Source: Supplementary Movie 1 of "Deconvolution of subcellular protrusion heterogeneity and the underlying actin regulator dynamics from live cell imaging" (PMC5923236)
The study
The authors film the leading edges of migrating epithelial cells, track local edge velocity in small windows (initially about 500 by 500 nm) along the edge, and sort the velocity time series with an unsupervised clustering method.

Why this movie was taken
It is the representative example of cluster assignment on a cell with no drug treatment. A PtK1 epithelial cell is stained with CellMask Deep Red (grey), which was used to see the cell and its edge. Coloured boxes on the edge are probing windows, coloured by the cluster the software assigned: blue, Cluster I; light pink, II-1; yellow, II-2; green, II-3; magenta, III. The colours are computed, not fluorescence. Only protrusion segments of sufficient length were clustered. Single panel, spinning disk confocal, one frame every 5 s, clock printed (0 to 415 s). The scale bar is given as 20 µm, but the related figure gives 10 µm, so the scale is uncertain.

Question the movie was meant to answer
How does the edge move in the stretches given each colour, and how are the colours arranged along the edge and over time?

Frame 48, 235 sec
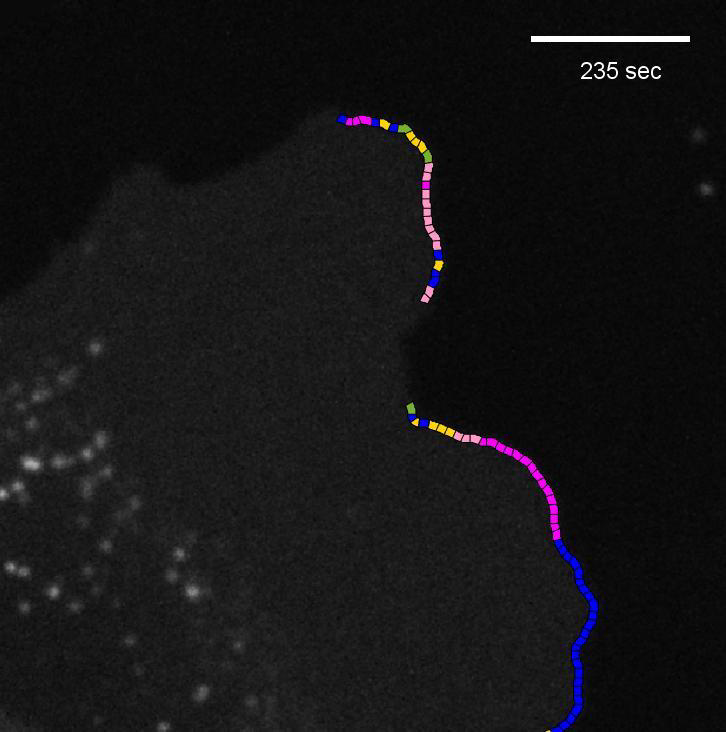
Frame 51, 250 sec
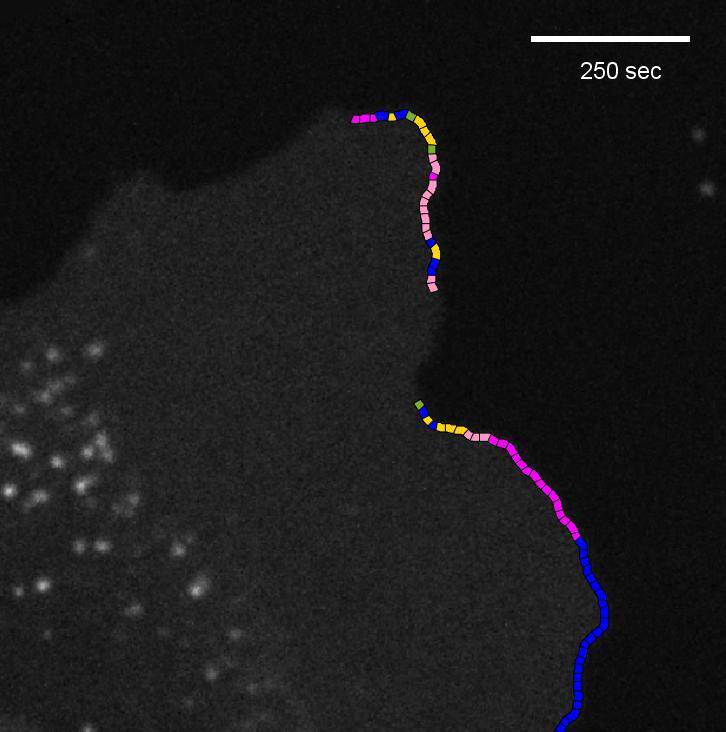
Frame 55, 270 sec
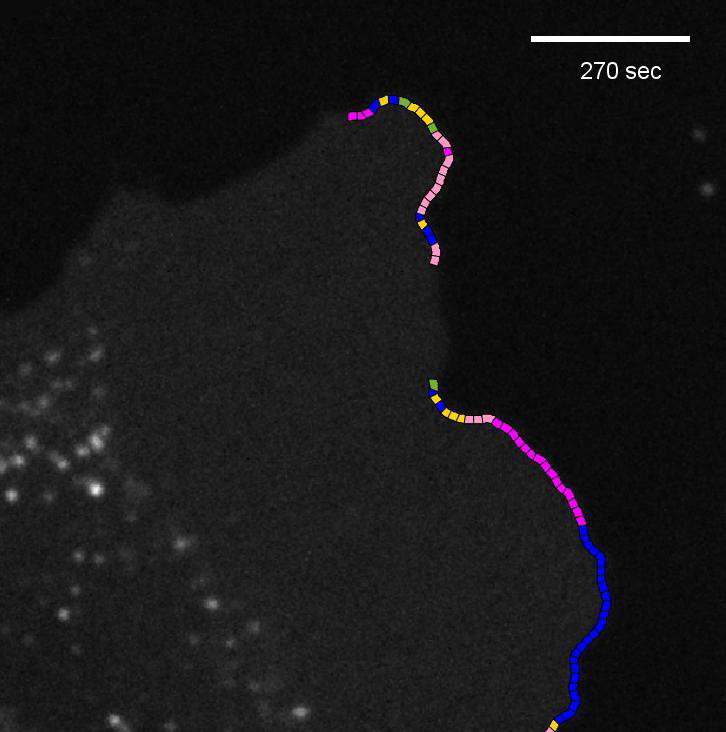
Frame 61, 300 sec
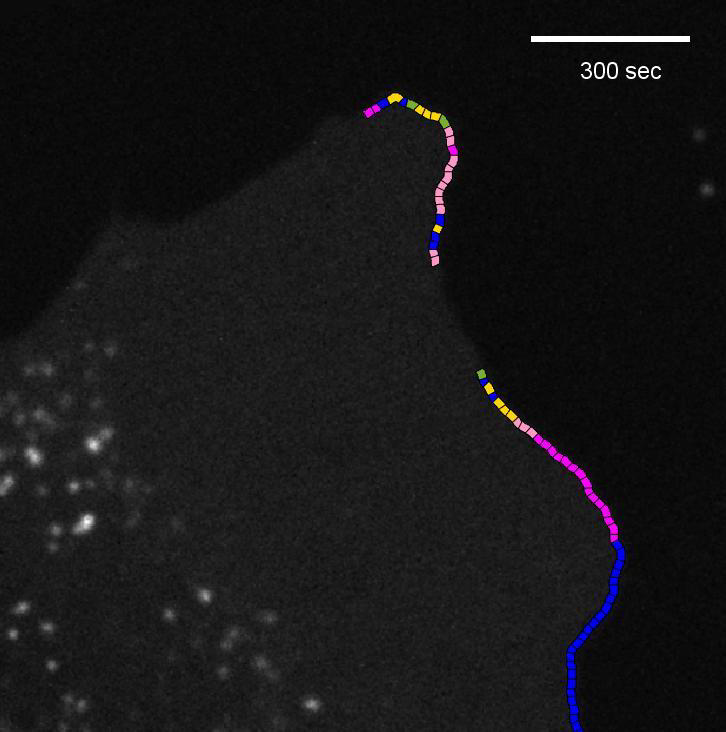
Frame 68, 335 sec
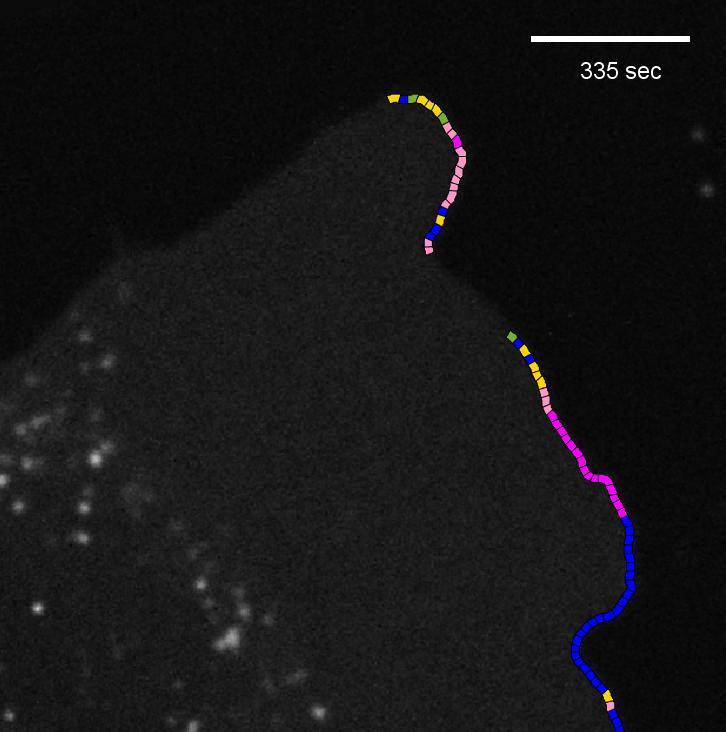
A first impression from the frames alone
One point of the edge stays in the same place for about 180 s while the front advances on both sides. Seen: the notch floor is already at its final position at about 235 s. It stays there to 415 s, within about 5% of a scale-bar length, and the shallow dent deepens into a narrow cleft because both flanks pass it. The notes dated this hold only from 335 s, so it lasts roughly twice as long as reported. Extracellular specks stay fixed too, so stage drift is not hiding motion. Inference: a long-lived adhesion, retraction-fibre root or local contractile anchor fixes one site in the substrate frame. The site keeps a 'fluctuating' Cluster I label although its net motion is almost zero. A place where local assembly simply stays off could look the same.

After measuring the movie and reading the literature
A dent stays put between two advancing lobes
In this one cell a stretch of the front stops for about three minutes while first one neighbour and then the other moves on, leaving a notch; its coloured label comes from software boxes that slide past the stopped place, and what holds the place still was not tested.

Not tested: what holds this place still. The movie has a membrane dye only, so adhesion, actin and myosin are unseen, and no null tells how often independent lobes leave such nodes by chance.

What is seen is one notch in one untreated PtK1 cell. In 37 of 37 frames from 235 to 415 s the edge passes within 8.5 px of one substrate position (SD 3.0 px). The two clear specks shift by less than 2 px and no frames repeat. The hold is real.

Its form differs from the first description. For the first minute a plateau of 50-60 px is stalled; the 'deepest row' then often lay at the limit of my search range, so there was no true point floor. The edge had overshot the site by 13.9 px at frame 43 and 8.5 px at frame 52 before falling back. The upper flank steps out at 230-250 s, part of the upper wall retracts 14-20 px, and the lower flank restarts only at about 300 s. A localised floor exists from about 310 s, about 105 s rather than 180 s.

No one labelled piece of edge is fixed there. The adjacent yellow box goes from 81 px to 17 px from the floor and back to 70 px, while the magenta/blue border on the other side moves oppositely; the sum stays at 219-227 px. The row of sampling boxes slides past the floor. As labels belong to whole protrusion segments, a stalled place keeping the 'fluctuating' colour is expected.

Recurrence is weakly supported. A test adjusted after a first version failed returns 20 candidates across 5 of 5 other movies (14 at tighter tolerance). I inspected 1 of 20, in the DMSO movie: it holds about 180 s while both walls advance, then opens. I claim one confirmed further case, not a general rule.

The simplest explanation is local failure of protrusion between two lobes with different timing (about 60%, inferred). An adhesion or fibre root (22%) or a contractile arc (15%) is not excluded; the overshoot and fall-back fit them at least as well.

Nearest opened paper: PMC4167701, lamellipodia pausing for minutes at maturing adhesions. Adhesion pin points (PMC2535565) and contractile concave edges (PMC12527913) are also in print. Fig. 2 of the source was opened; it seems to end near 200 s, before the hold, and shows similar converging contours without comment. Figs 1, 3-7 and supplementary figure pages were not opened as images.

What is left is the timing of one notch and the measured sliding of boxes: sound, but ordinary.

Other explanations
1. Long-lived adhesion or retraction-fibre root (about 22%). For: fixed in the substrate frame within about 0.6 um; fall-back to a stable place; pausing edges at maturing adhesions in print (PMC4167701). Against: no adhesion marker; no fibre noticed in the crops of; stall starts as a plateau of 3-4 um. Not excluded.
2. Local contractile arc or cable (about 15%). For: upper wall retracts 14-20 px at 250-320 s; concave epithelial edges favour contractile cables (PMC12527913). Against: after 310 s the floor does not retract further. Not excluded.
3. Artefact of segmentation, drift or repeated frames (about 3%). Against: nearly fixed specks, no repeats, and the grey cell border agrees with the overlay by eye. My segmentation uses the overlay as part of the mask, so it is not wholly independent of the authors' edge.
4. Membrane moving through a fixed shape minimum: compatible with any of these. Software boxes do slide, but they are sampling positions, and membrane identity cannot be tested with this dye.

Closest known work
Nearest opened: PMC4167701 (passages): filopodia shaft adhesions mature where the lamellipodium pauses; maturing ones stay in contact with a pausing edge for 542 +/- 360 s. Same: local pause of minutes in the substrate frame. Differs: adhesions are imaged, in fibroblasts, and no notch between two lobes is described in what I read.
PMC2535565 (passages): adhesions as discrete pin points; festooned lamellipodium/lamellum boundary between them. Differs: internal boundary, not the cell edge.
PMC12527913 (passages): lamellipodial crawling at convex and purse-string movement at concave epithelial gap edges. Differs: multicellular gaps over hours.
PMC3086868 (not opened; abstract): adhesion strength and keratocyte shape.
PMC5923236 (source, opened): same cell; similar nodes visible in Fig. 2a, not discussed.
Left as new: only the timing of this one notch and the measured slide of the analysis boxes past it. Searches matched titles and abstracts only.

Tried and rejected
Unbroken-run dwell test at 4 px failed its positive control: 0 pinned notches in the main movie, 1, 0, 3, 0, 0 in Movies 2-6. It was replaced by the 90%-of-180-s test with looser tolerance in the main movie (5-6 px), which finds the notch; this choice was made after seeing the failure, so its counts are exploratory. It also flags the notch's upper wall as a separate site, so sites can be double counted. The third dim speck was too faint for drift. The 235 s date for a finished point floor was rejected. 'Keeps a Cluster I label' as evidence about biology was rejected. My earlier wording that similar notches are found in all the other movies was withdrawn: 1 of 20 candidates was inspected.

